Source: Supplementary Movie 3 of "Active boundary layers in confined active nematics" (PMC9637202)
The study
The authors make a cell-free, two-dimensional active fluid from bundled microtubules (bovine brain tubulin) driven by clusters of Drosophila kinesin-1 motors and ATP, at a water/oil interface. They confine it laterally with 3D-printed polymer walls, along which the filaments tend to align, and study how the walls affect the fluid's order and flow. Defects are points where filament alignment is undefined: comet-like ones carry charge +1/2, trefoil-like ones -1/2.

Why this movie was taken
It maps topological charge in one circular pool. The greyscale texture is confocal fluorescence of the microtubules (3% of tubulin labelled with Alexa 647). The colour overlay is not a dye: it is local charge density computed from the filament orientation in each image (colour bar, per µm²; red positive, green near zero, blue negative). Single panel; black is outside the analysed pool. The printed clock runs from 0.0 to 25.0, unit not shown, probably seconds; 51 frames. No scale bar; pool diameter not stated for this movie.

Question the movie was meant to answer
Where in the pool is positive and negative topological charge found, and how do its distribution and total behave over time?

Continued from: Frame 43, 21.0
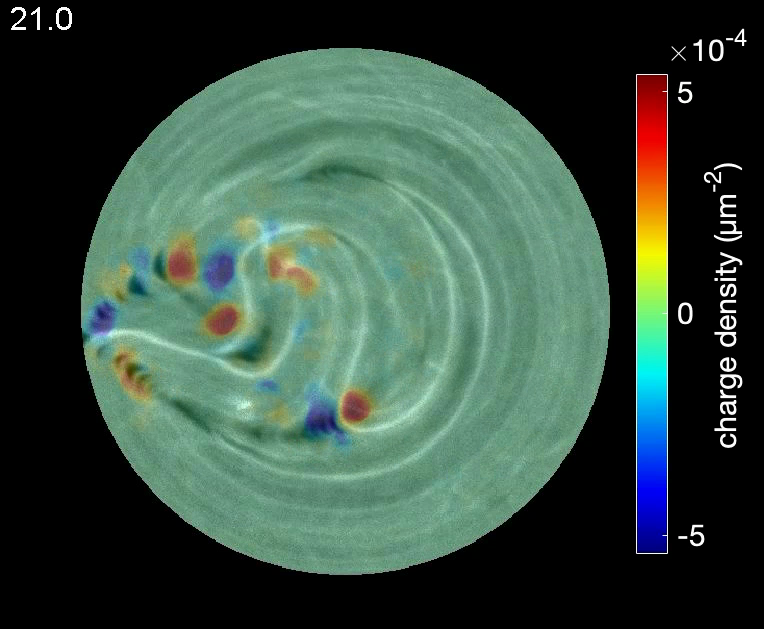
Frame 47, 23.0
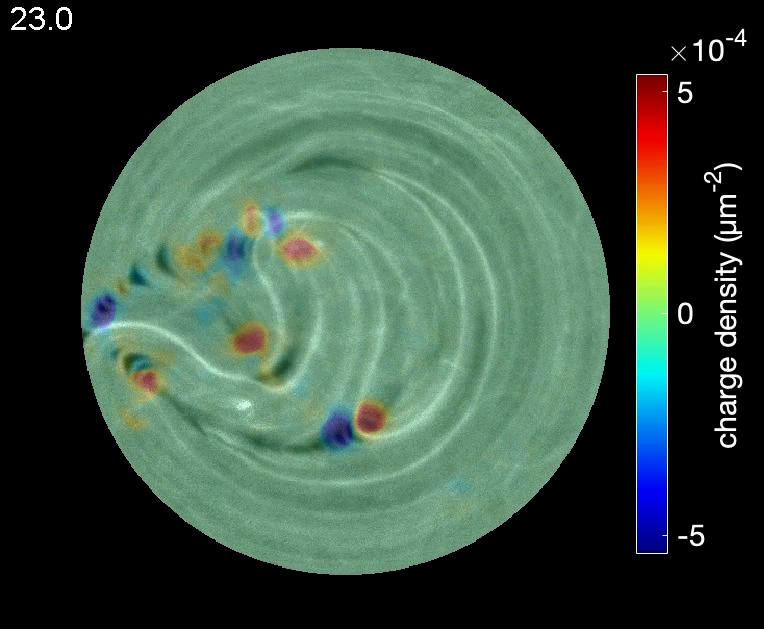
The pair torn open where the stem doubles back keeps separating, which strengthens the case for real defects. Its positive runs steadily toward the filament-poor pocket with a thin dark streak behind it, while its negative moves the other way, almost doubling their spacing. That fits a self-propelled +1/2 leaving a -1/2 carried by flow.

The same negative now lies beside the far-flank positive, which spreads and fades as the negative weakens. Annihilation with this new partner may be starting, though neither has vanished.

At the stem's upper bend, weak plus and minus strengthen together, probably because buckling sharpens local misalignment. The curl positive's lobes merge into one spot farther inward, so they were one core.

Across the root, the stalled positive condenses and resumes moving inward along its crack. Beside the main bend, the core and negative advance together, closing only slightly. The wall negative stays at the root, which remains the pool's only visible wall defect.

Counting weaker spots, roughly six positives face four negatives, still compatible with net +1.

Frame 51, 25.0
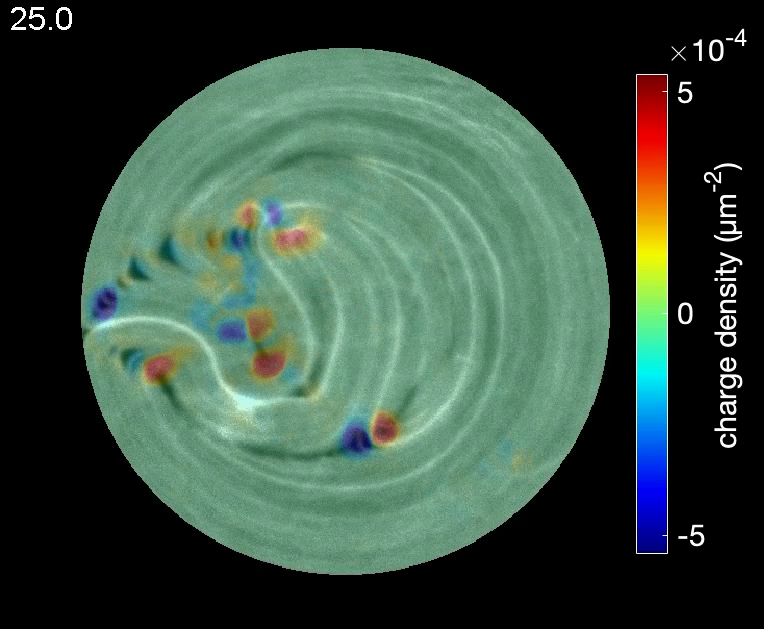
The fluid ends the movie still making defects in pairs. The positive that left the stem's fold keeps running toward the filament-poor pocket, lengthening its dark wake, as a self-propelled +1/2 should; it and the negative it was born with are now about a quarter of the pool diameter apart. Beside that wake, a negative that flickered at 23.5–24.0 sharpens again at 25.0 with a plus beside it, perhaps a new tear in the depleted wake, though one step is too brief to prove it. The bundle folds more sharply and squeezes the pocket into a thin crack, as expected if kinesin extension outpaces what its neighbours can yield.

The far-flank positive contracts, closes on its negative partner and fades, so annihilation looks nearer but is incomplete. Across the root, the positive strengthens and moves inward toward the bowed stem, leaving negative charge dominant near the wall. The hairpin core and its negative still advance together, but their spacing has shrunk by about a tenth since 23.0.

By eye, about seven positives face five negatives: the count has grown on both sides while the difference stays two. Defect number therefore fluctuates around a balance compatible with net +1, concentrated in the disordered sector; the opposite arcs show only flickering flecks.

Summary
Kinesin-1 clusters burn ATP to slide microtubules, so bundles lengthen, buckle and tear. This movie shows the bends and tears; the motor action is inferred. Wall-parallel arcs fill most of the pool, while one bundle leaves the wall steeply, folds into a hairpin, advances, and buckles at its shoulder (6.5–9.5). Meanwhile the wall layer fails beside it. A notch opening at 2.0 on the far flank slides along the wall and merges with the drifting bundle root at about 7.0; a second, opening near 5.5 on the near flank, grows its own root and merges at 15.5–16.0. Each time, a positive caught between the sites disappears, probably two -1/2 wall defects joining by absorbing a +1/2. Inside, small spots of both signs form and vanish together, though some are probably poorly resolved orientation. From 14.0–15.5 a compact +1/2 core follows the main bend. Afterwards one wall defect remains; a pair torn at the stem's fold by 19.5 separates to about a quarter of the pool diameter by 25.0.

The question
The movie answers it largely. Location: about 80–100% of the charge lies in the half of the pool holding the bundle root, along cracks, bends and wall sites; the opposite arcs carry only flickers. While several wall sites coexist, both signs mix near the wall. Once one remains (from 16.0), the positives in its seams move inward, and by 22.5–25.0 the wall strip is net negative while the interior is net positive. Total: integrating the overlay and taking the isolated hairpin core as +1/2, the net stays near +1 in every frame (scatter about 10%), although positive charge alone varies 1.8-fold. Positive and negative rise and fall together (correlation 0.95). Charge is thus made and lost in balance, as filaments lying along a closed wall require. The colour baseline drifts between frames and charge is clipped at the wall, so the exact value is approximate.

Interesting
First, the wall defect seems to sustain itself. A longer movie of this same pool shows the bundle root drifting some 80–90° around the wall over several hundred clock units while the pattern persists, which argues against a fixed wall flaw. I am confident of this; the mechanism, perhaps inflow feeding the root, is a guess. Flow mapping near the root would test it.

Second, orientation heals without microtubules returning: at 9.5 the void's charge fades while a crack remains. Density and alignment may therefore recover at different rates. Moderately sure, since sparse filaments weaken the analysis. Denser labelling, and comparing intensity with charge after each tear, would test it.

Third, opposite charges can approach very slowly. The hairpin core and its negative travel together, yet their spacing shrinks by only about a third from 17.0 to 25.0. Self-propulsion or shared flow might offset their attraction; alternatively, this is one distorted region. This is tentative. Tracking pair spacing and core orientation at varied ATP, with flow measured simultaneously, would help.

